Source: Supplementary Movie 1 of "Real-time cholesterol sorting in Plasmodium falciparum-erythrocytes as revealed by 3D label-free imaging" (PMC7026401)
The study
The authors use label-free time-lapse holotomography, which reconstructs the 3D refractive index (RI) of live cells from holograms taken at 49 illumination angles, to study membranes and cholesterol in human red blood cells with and without the malaria parasite P. falciparum.

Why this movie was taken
It belongs to the baseline description of non-parasitized human erythrocytes, apparently without the cholesterol-removing drug methyl-β-cyclodextrin (the caption gives only the movie number; the condition is taken from the text). No dye is used; colours are RI ranges that the authors assign to parts of the cell: red, outer membrane leaflet (1.331-1.353); yellow, inner leaflet (1.330-1.403); blue, membrane cytoskeleton or protein complex (1.369-1.397); gray, cytosol. Single panel, 3D rendering. The printed clock runs from 00:00:00 (frame 001/300) to 13:20:00 (frame 081/300, last usable frame), about 10 min per numbered frame if evenly spaced. No scale bar length is given.

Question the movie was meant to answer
How are the RI-mapped layers arranged in uninfected, untreated erythrocytes, and do they change over time?

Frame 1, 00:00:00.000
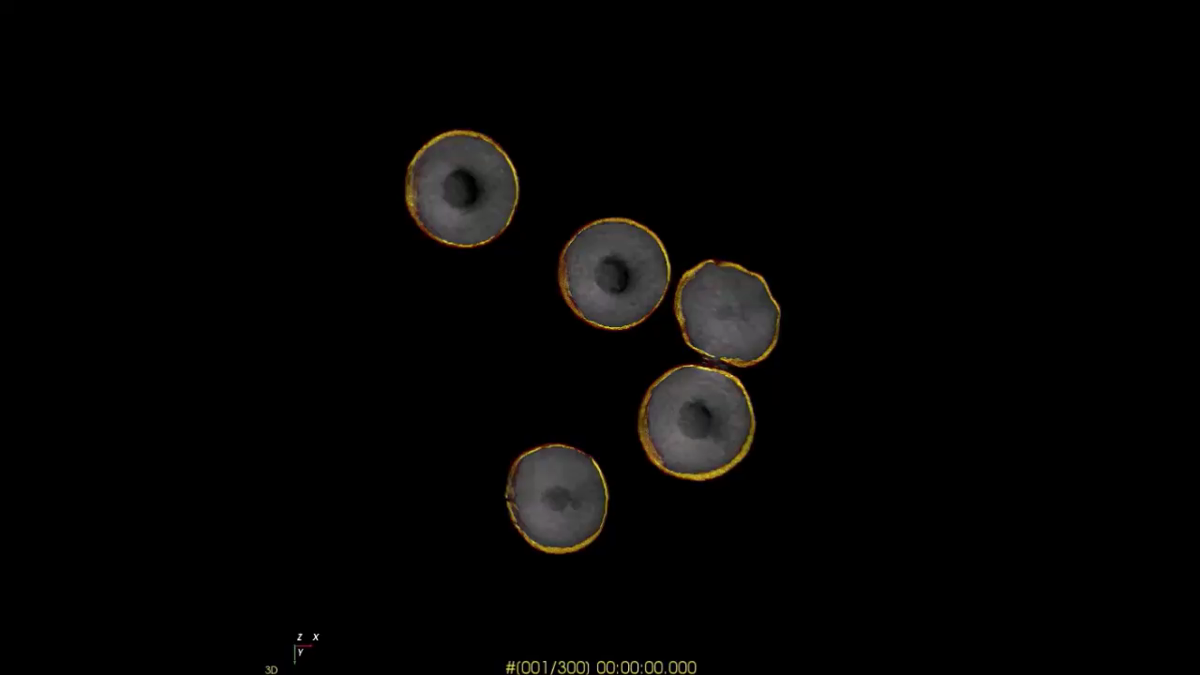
These are five human erythrocytes, cells without nucleus or organelles: a haemoglobin-rich cytosol wrapped in a cholesterol-rich bilayer, which is anchored from below to a spectrin-actin network through band 3-ankyrin and junctional complexes. In red cells generally, excess surface area over volume and the balance between leaflet areas and skeletal elasticity produce the biconcave disc, while ATP-driven ion pumps and lipid flippases maintain volume and lipid asymmetry. With no parasite and apparently no cholesterol removal, the movie asks whether this arrangement holds over hours.

At the start the cells are intact: each keeps a continuous haemoglobin-filled interior inside a rim in the inner-leaflet RI range, with a thin, patchy outer-leaflet fringe. No signal assigned to the cytoskeletal range is displayed, so the spectrin network is not mapped here; its absence says nothing about the skeleton itself. Because a bilayer is only about 5 nm thick, these shells probably also reflect the blurred RI step from medium to haemoglobin, so rim thickness is not leaflet thickness.

Three cells are round discocytes with deep central dimples. A fourth has a shallow, irregular dimple, and the fifth has a gently scalloped edge and almost none, perhaps early echinocytic change, since a disc undulating around its rim is the first echinocyte stage (PMC6474605). The scalloped cell nearly touches a discocyte, with faint outer-leaflet-range signal in the gap, possibly adhesion or merely overlapping RI edges.

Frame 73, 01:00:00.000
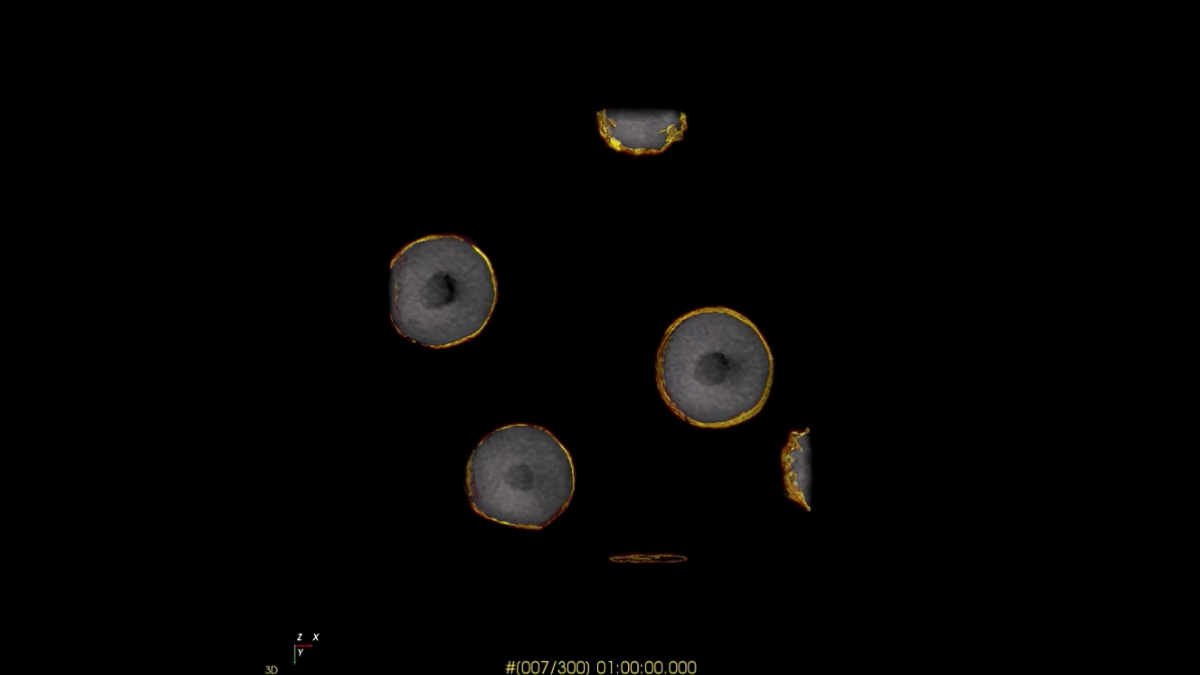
Over this hour the red cells hold their biconcave architecture while their neighbours change by passive movement. Erythrocytes have no motility machinery, so drift in the medium probably carries them. The right-hand discocyte and the lower cell wander by up to about half a cell diameter between time points but stay in the same part of the field, perhaps weakly held by the coverslip, while others leave or enter. The third nearly whole discocyte cannot be securely matched to one of the original discocytes across the 10-minute gaps.

The two resident cells keep a continuous haemoglobin-filled cytosol and a rim mainly in the inner-leaflet range, with no sign of lysis, marked swelling or sustained spiculation. The lower cell's irregular dimple became a rounder, still shallow one within 10 minutes and its outline flexes slightly, as expected of a membrane supported by an elastic spectrin network. The scalloped cell separated from its neighbour by 10 minutes, arguing against firm adhesion, then left, so its fate is unknown.

A second red-cell form is now arriving. Two partial cells at the volume boundary carry ragged, knobbed inner-leaflet-range rims by 01:00, and the roughness lies on their free edges as well as where the volume cuts them. They are probably crenated cells, although too little of each is visible to be sure.

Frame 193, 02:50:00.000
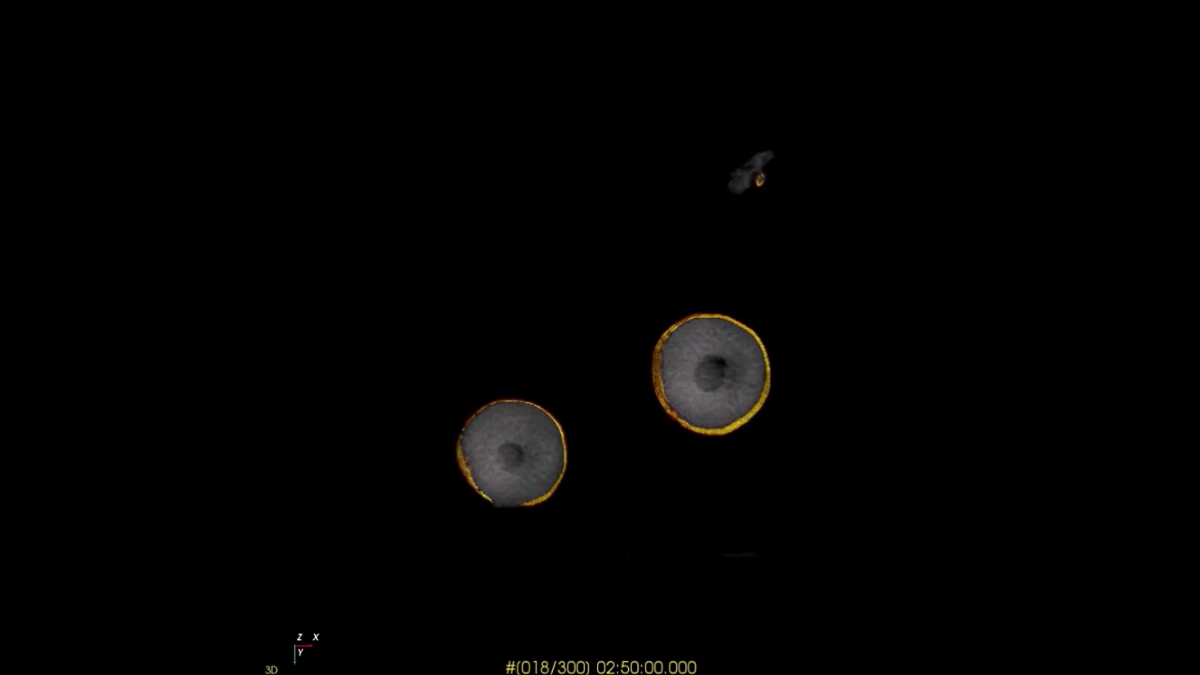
Two red-cell shapes now coexist: the resident cells remain discocytes while clearly crenated echinocytes pass through. By 01:10 a whole crenated cell is in view, with short spicules around its edge and knobs in the inner-leaflet range across its face, and a second bears a long finger-like process. By 02:50 the echinocytes and the left discocyte have gone.

Crenation comes in degrees. Most of these echinocytes are compact and densely spiculated, about three-quarters the diameter of the right discocyte, whereas a crenated cell at 02:10 is nearly as broad as the lower discocyte, with few coarse bumps, resembling an earlier, flatter stage. Echinocytes in general form when the outer leaflet expands relative to the inner, with the spectrin skeleton resisting the bending; ATP loss, alkaline pH or nearby glass can favour this (PMC6474605). The cause here is unknown, and no discocyte is seen converting. Passive transport probably explains their passage.

Both residents keep their dimples and haemoglobin-filled cytosol, even after an echinocyte lay almost against the right one at 01:30 and close to the lower one at 02:00. The lower cell's rim gap at 02:50, without haemoglobin loss, is more likely a reconstruction dropout than rupture. A small fragment with its own membrane-range ring has been in view since 01:50.

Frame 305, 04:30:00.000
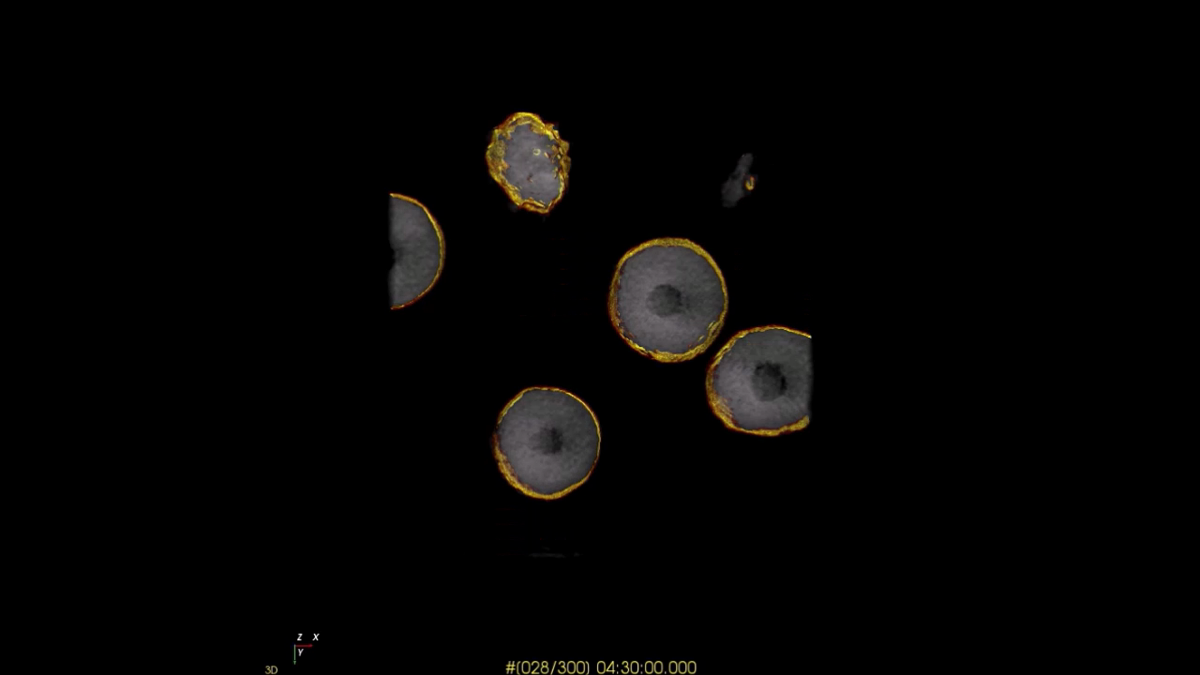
The two resident red cells remain discocytes while wandering independently, so the membrane-skeleton balance holds even as the cells move. They nearly touched at 03:20 and were apart again by 03:30, which again argues against stable adhesion. A small fragment nearby turned in place, so stage drift cannot explain their motion. The residents shift by up to about half a cell diameter in 10 minutes yet have stayed within roughly one diameter of their starting region, while most visiting cells are replaced within 10-20 minutes. That suggests a loose restraint, perhaps a few weak contacts with the coverslip, rather than firm anchorage or free diffusion.

New discocytes and echinocytes passed through. The echinocytes lack a visible dimple, have a smaller outline and a brighter cytosol-range interior, consistent with crenation drawing them toward a thicker, more spherical form; other holotomography work also measures echinocytes as narrower and more spherical than normal cells (PMC10288613). At 03:50 one abutted a discocyte, and another lay beside the right resident. That resident kept its dimple and had a smoother rim at 04:10, so proximity did not cause lasting crenation. Its uneven lower rim at 04:30 may reflect flexing, tilt or a neighbour's RI blur.

The gap in the lower resident's rim closes by 03:10, although the rim stays patchy, and its cytosol is unchanged, supporting reconstruction dropout rather than rupture.

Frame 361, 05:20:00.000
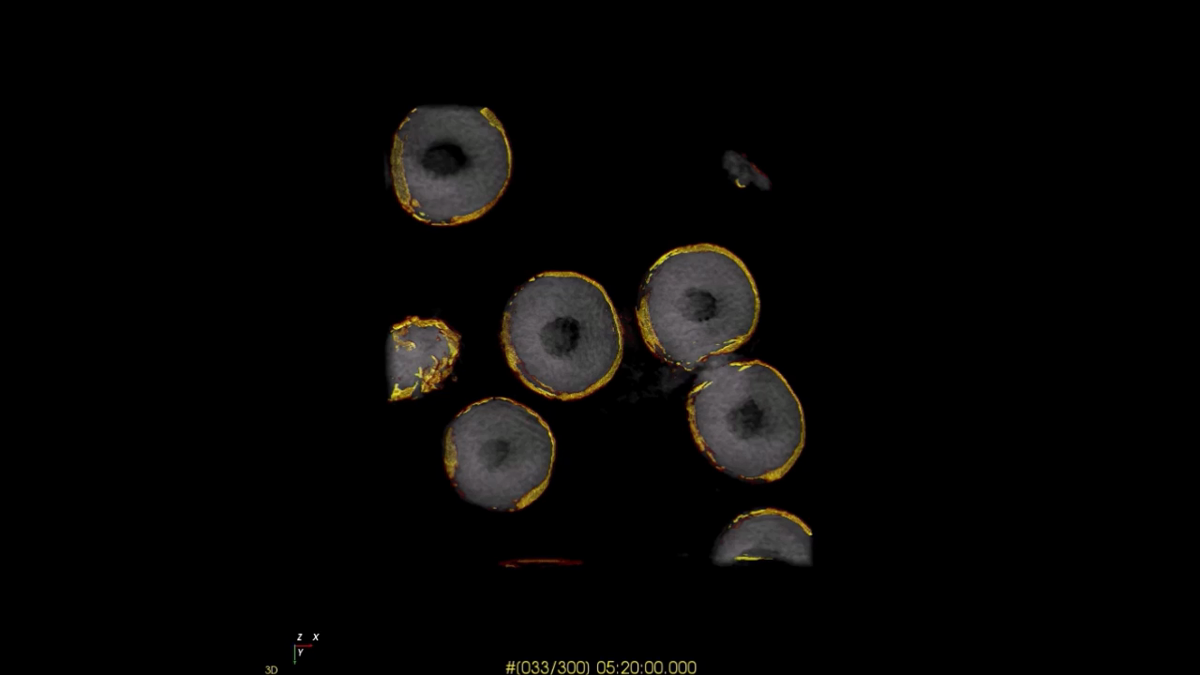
The discocytes keep their shape through crowding, and cell contact now shows what the mapped rim really is. The right resident and its neighbour touched at 04:50, separated by 05:00 and are in contact again at 05:10 and 05:20. Where they meet, the inner-leaflet-range rim breaks up and, at 04:50 and 05:20, faint cytosol-range signal bridges the gap, yet both keep their dimples and undiminished haemoglobin. Fusion or leakage is therefore unlikely; the neighbour's haemoglobin probably blurs the RI step that creates the rim. Repeated contact may reflect weak attraction or just crowding.

An echinocyte at 04:40 lay against the lower resident with a finger-like process over its edge, and a similar process is visible on one at 04:50 and 05:10. In echinocytes generally, such processes can shed microvesicles, but no shedding is seen here. The lower resident stayed smooth.

A smaller, smooth cell without a dimple passed at 05:00, possibly a spherocyte that has lost membrane area relative to volume, though its origin is unknown.

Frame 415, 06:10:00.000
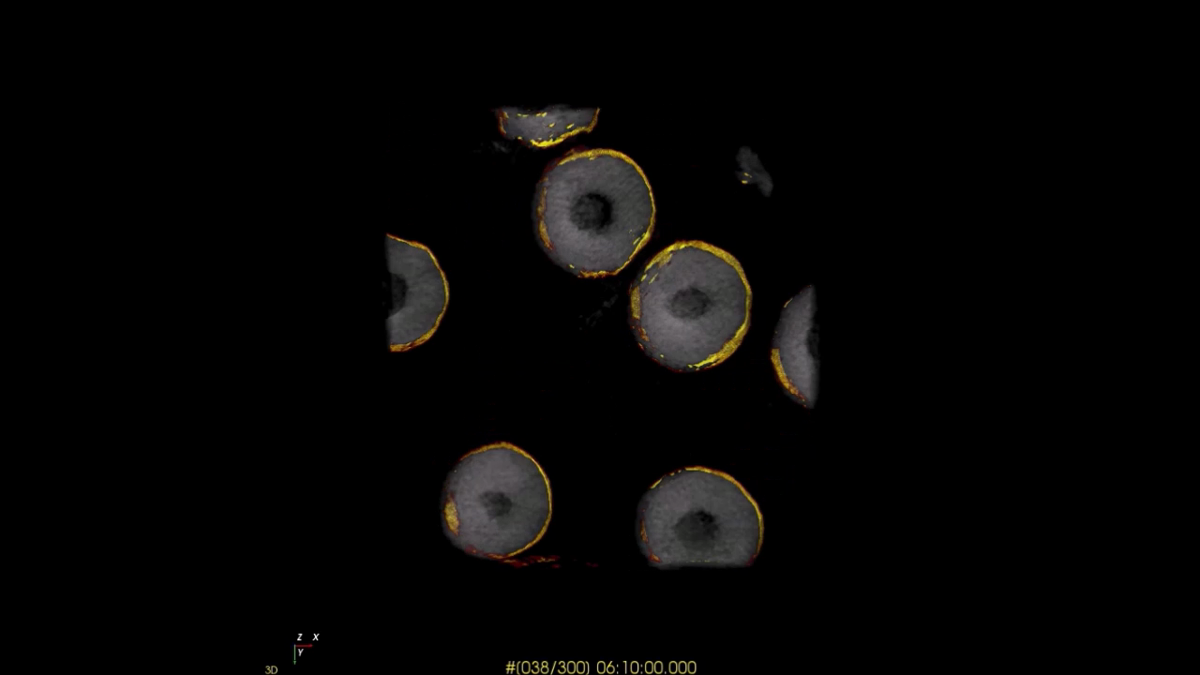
The discocytes stay biconcave through a series of close encounters, which argues against lasting adhesion or membrane fusion, but their mapped rims are becoming less complete. The right resident and its neighbour, still joined at 05:30, are apart by 05:40. The resident's lower rim refills only partly: it is dotted at 05:50 and 06:00 although no cell lies directly below it. The lower resident's rim, almost closed an hour earlier, covers only about 55-75% of its edge. Neither loses haemoglobin, and the lower one's dimple is clearer than before. Contact blur therefore explains only some of the gaps; a slow shift in reconstruction or medium RI may add to it.

The central discocyte almost touches the right resident at 05:30, nears the lower resident at 05:50 and meets an echinocyte at 06:00. By 06:10 what are probably the same two cells have moved the same way and remain close, while the right resident barely shifts; brief attachment or shared local flow could explain this. The discocyte stays smooth and deeply dimpled, so contact does not visibly pass crenation on within 10 minutes.

Its edge facing the right resident flattens when they are close, perhaps elastic yielding or RI overlap. Thick inner-leaflet-range patches lie on the same side of several independently drifting cells, suggesting a viewing or reconstruction effect rather than fixed membrane domains.

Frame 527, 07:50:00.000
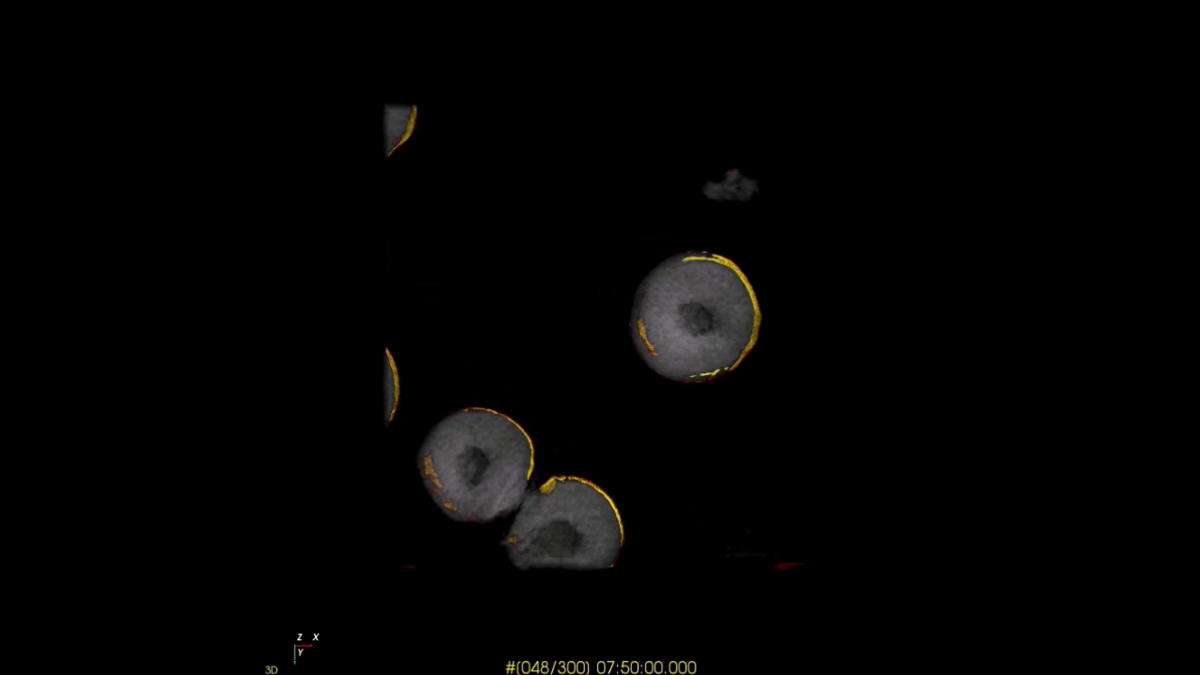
The discocytes keep their biconcave form through nearly two more hours of encounters, so the membrane-skeleton balance still holds. At 06:20 the right resident sits in a row between two discocytes, the lower of which also lies beside the lower resident, but by 06:30 the row has broken up. These red cells meet edge to edge, unlike the face-to-face stacks of rouleaux, and separate freely, so any attraction is weak.

By 07:50 the lower resident abuts a newly arrived discocyte. Its dimple is elongated, and the inner-leaflet-range rim vanishes where they meet, while the neighbour bears a small knob beside the contact. Elastic yielding probably contributes, but RI overlap could distort the apparent edges; both cells retain haemoglobin.

The rims of both residents thicken and fill out at 07:30 and are thin and incomplete again by 07:50. Such simultaneous change suggests altered reconstruction rather than leaflet remodelling.

Crenation persists in the preparation. A densely spiculated echinocyte, with ring-like inner-leaflet-range knobs across its face, is in view at 07:00 and gone by 07:10, so its fate is unknown. The discocytes sharing the field at 07:00 stay smooth.

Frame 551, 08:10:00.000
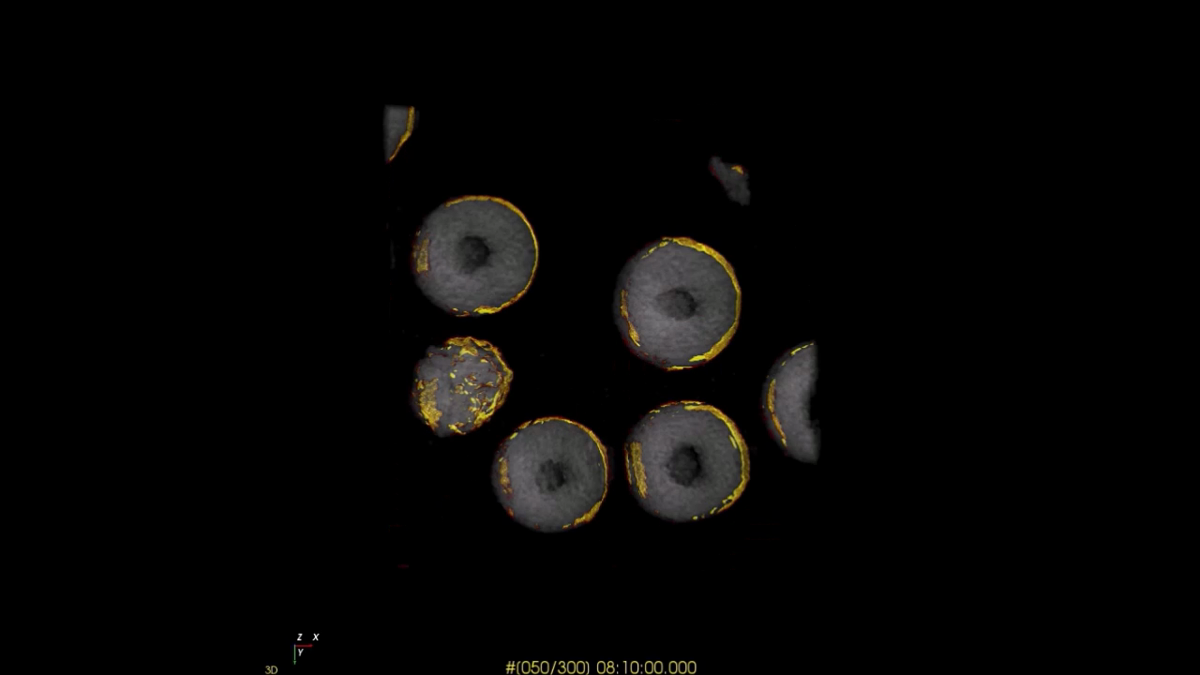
The discocytes recover promptly from contact, as expected of an elastic spectrin network bearing reversible rather than permanent strain. By 08:00 the lower resident has parted from its neighbour, its dimple is compact again and its rim is restored where they met. RI overlap at the contact could account for some of the earlier distortion.

The right resident then repeats the cycle: at 08:00 it meets a discocyte below, with a broken rim and faint bridging signal, and by 08:10 they are apart with dimples and haemoglobin-filled cytosol intact. This again favours RI blur over fusion. What is probably the same discocyte now lies close to the lower resident.

An echinocyte, only partly in view at 08:00, is whole by 08:10: smaller, without a visible dimple, and covered in inner-leaflet-range ridges. Its arrival confirms that crenated cells persist in the preparation, and the neighbouring lower resident stays smooth. Crenation therefore still looks like a property of individual cells, of unknown cause.

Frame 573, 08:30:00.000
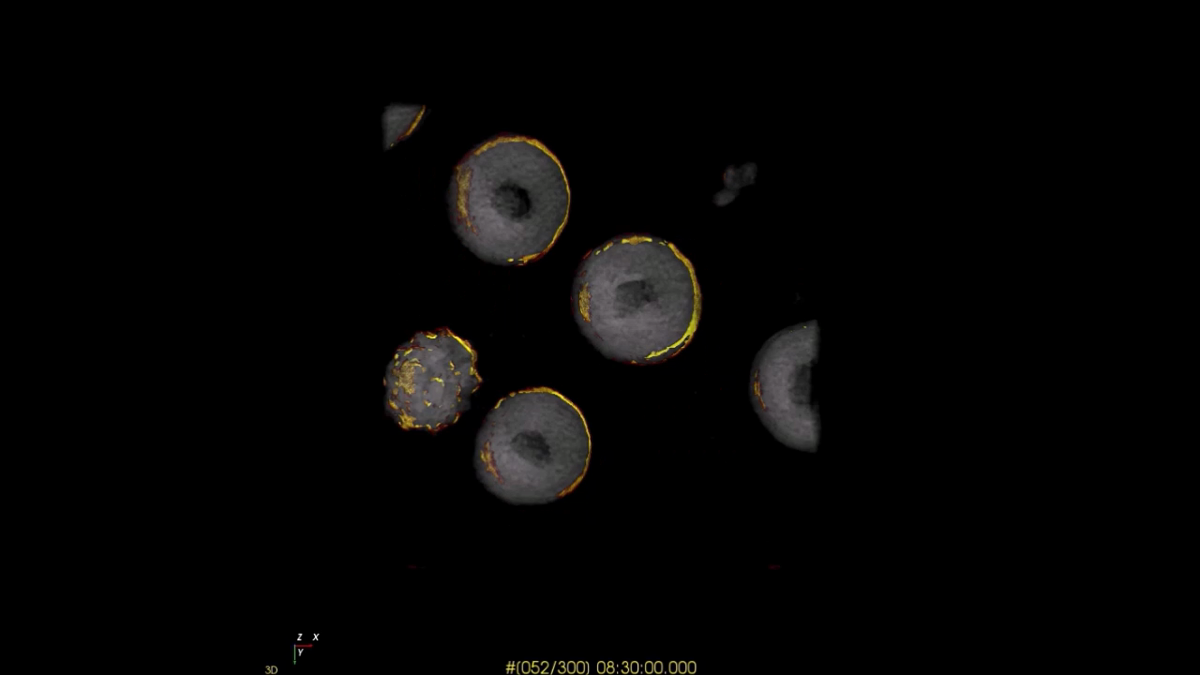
The discocytes again part from neighbours with their biconcave form intact, while crenation persists in the echinocyte. At 08:20 the echinocyte and the discocyte above it are joined by faint cytosol- and outer-leaflet-range signal; by 08:30 they are well apart and the discocyte is smooth, so contact left no visible crenation. The echinocyte's spicules and patches are rearranged at each time point, probably by tumbling, although the spicules themselves could be remodelling.

The right resident also touches the discocyte below it at 08:20, with a wisp of cytosol-range signal spreading sideways from the contact. Leaked haemoglobin could look like this, but it would dilute within seconds, and both cells keep filled interiors, so disturbed reconstruction is more likely. By 08:30 the wisp is gone and that discocyte is no longer in the same place; it probably drifted away, perhaps becoming the cell at the volume edge. A lysed ghost might be too faint to see, so its fate is unproven. The right resident's dimple is now angular, consistent with flexing or tilt.

